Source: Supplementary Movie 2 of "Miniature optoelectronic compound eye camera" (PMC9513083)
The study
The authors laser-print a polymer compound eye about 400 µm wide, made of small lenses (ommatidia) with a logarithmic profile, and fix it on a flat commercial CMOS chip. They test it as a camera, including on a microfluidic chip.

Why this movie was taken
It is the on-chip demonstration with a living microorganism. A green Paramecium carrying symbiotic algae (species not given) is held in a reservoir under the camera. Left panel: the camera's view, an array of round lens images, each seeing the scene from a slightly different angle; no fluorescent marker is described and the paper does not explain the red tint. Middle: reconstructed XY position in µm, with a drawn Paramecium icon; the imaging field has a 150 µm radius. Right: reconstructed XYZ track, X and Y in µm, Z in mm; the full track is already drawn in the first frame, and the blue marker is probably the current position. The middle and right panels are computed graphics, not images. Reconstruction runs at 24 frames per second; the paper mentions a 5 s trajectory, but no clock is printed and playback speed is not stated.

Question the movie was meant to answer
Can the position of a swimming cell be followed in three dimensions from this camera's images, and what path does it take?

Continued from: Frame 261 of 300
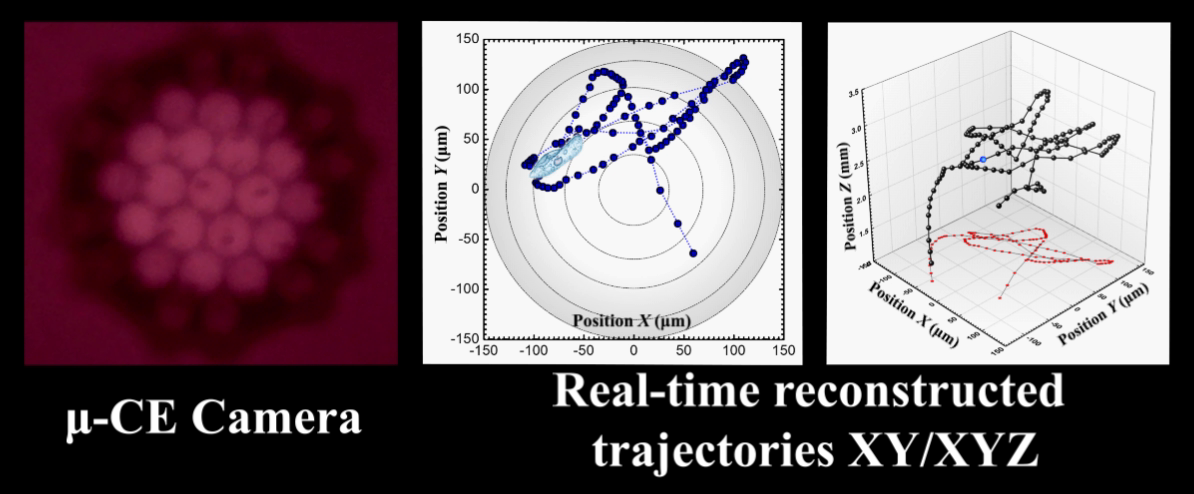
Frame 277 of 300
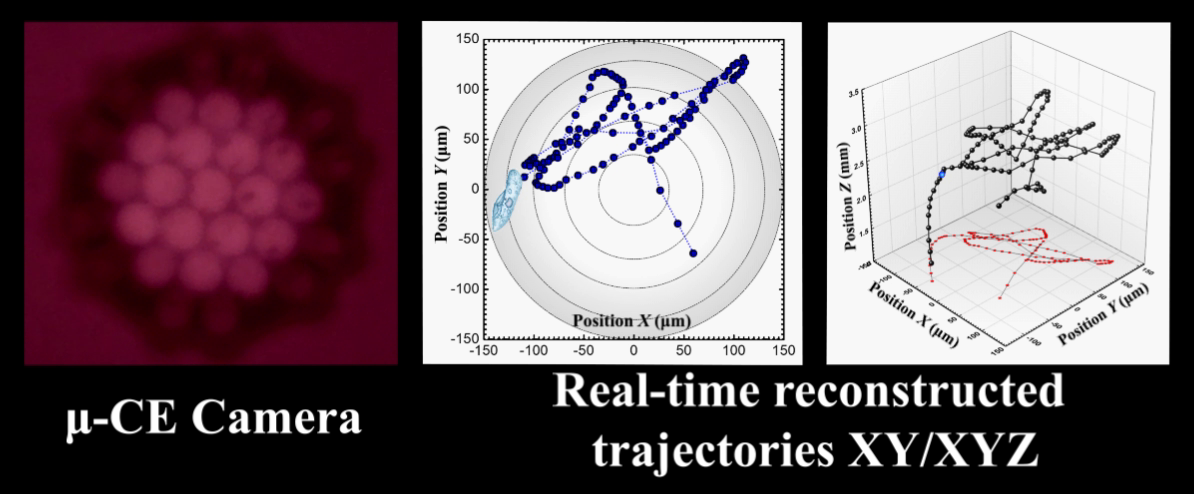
The Paramecium runs straight past the places where it turned back on this side, then brakes almost to a stop without retreating. It goes from about X −75, Y 34 to X −127, Y −11 µm, and the dark marks shift toward lenses on the opposite side of the array, supporting real movement. Its last position lies roughly 30 µm beyond both the third turnaround and the later weak turn, so a wall or stimulus fixed at those sites is not supported, unless it lies at another depth.

The marks slow from about 0.65 to below 0.1 mm/s within 0.25 s. At the end the body axis begins to rotate away from its course while the outline stays clearly elongated. The cell is therefore not seen end-on, as it was in its third turnaround, and this looks more like a stall at the start of a new pivot than a steep swim along the depth axis. A small calcium entry that weakens or reorients the beat would fit, though ciliary state is unresolved.

Computed Z falls by about 0.25 mm overall and keeps falling during the stall, but depth error may grow near the field's edge.

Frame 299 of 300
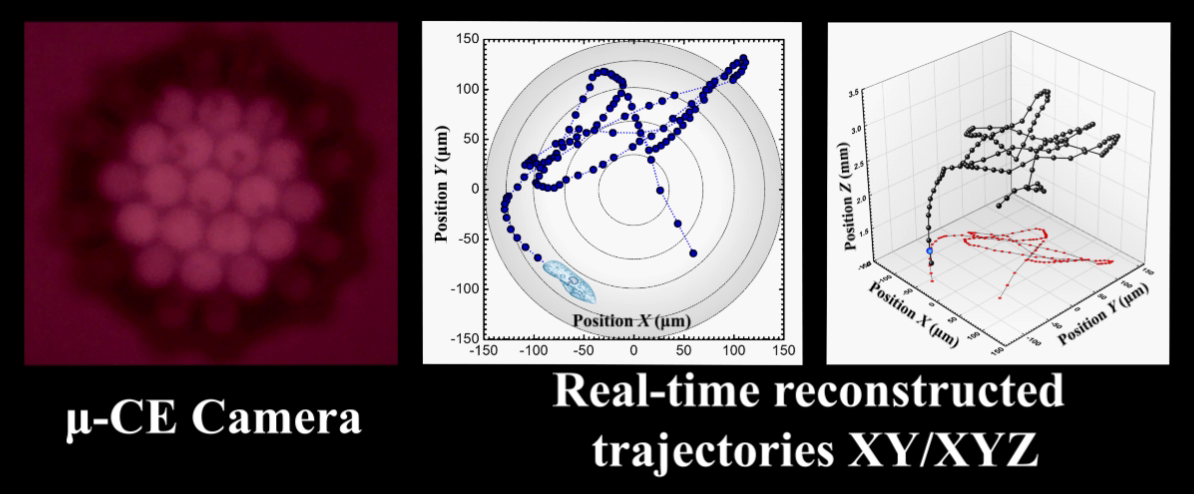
The Paramecium pivots by about 120° and leaves on a new course without a clear retreat, another turn of the gentle kind. Its body axis swings continuously for almost 0.4 s with the outline elongated throughout. At first the cell drifts across its own axis at 0.1–0.2 mm/s, then the body comes close to its line of travel and it accelerates. Its position arcs from about X −127, Y −11 to X −68, Y −92 µm, and the dark marks move to other lenses. By the end it reaches about 0.4 mm/s in the plot and 0.6 in the marks, so forward beating has probably recovered.

Computed Z falls by roughly 0.65 mm, or about 1.8 mm/s. That is several times the sideways speed, yet the cell never appears end-on, so the depth change is probably overestimated. Passive sinking is unlikely to explain it, since Paramecium is only about 4% denser than water (PMC8208649). If Z is distance from an overhead camera, falling Z would mean swimming upward.

Overall, the cell alternates runs with graded avoiding reactions at varied places. The sideways path is more convincing than its depth.

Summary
Paramecium swims by coordinated ciliary beating and, in other work, changes direction when depolarization lets calcium into its cilia: strong entry reverses the beat and backs the cell up, weak entry only reorients it (PMC8208649). Positions update 120 times in 300 frames, so at 24 per second the movie spans 5 s.

The cell makes runs separated by seven turns, near frames 16, 50, 86, 135, 183, 230 and 277 (0.3, 0.8, 1.4, 2.3, 3.1, 3.8 and 4.6 s). The marks in the lens images are elongated and show the body axis. In the first, second and sixth turns the cell retreats before its axis has swung round, so it probably swims backward: avoiding reactions. In the second and third it tips end-on. In the fourth, fifth and seventh it nearly halts and pivots through about 120–150° in roughly 0.4 s. Sideways speed ranges from below 0.1 to about 0.65 mm/s. Cilia and algae are not resolved, and front and rear cannot be told apart.

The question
For sideways position, yes. The shift of the cell's marks, measured directly, reproduces the plotted XY path without lag to within about 10–15 µm (compare frames 67, 176, 249 and 299). Exceptions are the first run, plotted at 0.9 mm/s when the marks suggest 0.6, the retreat near frame 230, and a missing position before frame 249. Absolute distances depend on a scale that is not checked here.

For depth, only partly. The plot returns about 1.3–3.2 mm in Z, but some changes are too fast to swim: about 0.8 mm in 0.2 s (frames 16–29) and 0.7 mm in 0.2 s (frames 111–123). The cell would then have to be nearly end-on, yet its outline stays elongated. The spacing of its repeated images, which should carry depth, shows no step at the first jump. Z direction is not defined.

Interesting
1. Turns range from backing up to pivoting on the spot in one cell. This may reflect graded ciliary calcium responses; backward phases of about 0.1–0.2 s match those measured elsewhere (156 ± 81 ms, PMC9946239). My confidence is moderate for the behaviour, low for calcium as the cause. Faster imaging with a calcium indicator, or low-calcium medium, would test it.

2. Turns come every 0.6–0.8 s, about 1.4 per second, against about 0.2 per second for spontaneous avoiding reactions in other work (PMC9946239, different conditions). Several fall on opposite sides of the field, at different spots. The cell may be turning as it leaves brighter light, since a drop in light triggers avoiding reactions in green Paramecium (PMC8208649), or it may be near an unseen boundary or unusually excitable. My confidence is low, because the light pattern is not shown and the track may have been chosen because the cell stayed in view. Resizing the light spot, with alga-free cells for comparison, would test it.

3. Computed Z falls by about 0.9 mm over frames 261–299, while the cell stays mostly side-on. This may be a smaller real movement in depth, stretched by the reconstruction. My confidence is moderate that its size is overestimated, low for its direction or cause. A calibrated side camera would separate swimming from depth error.

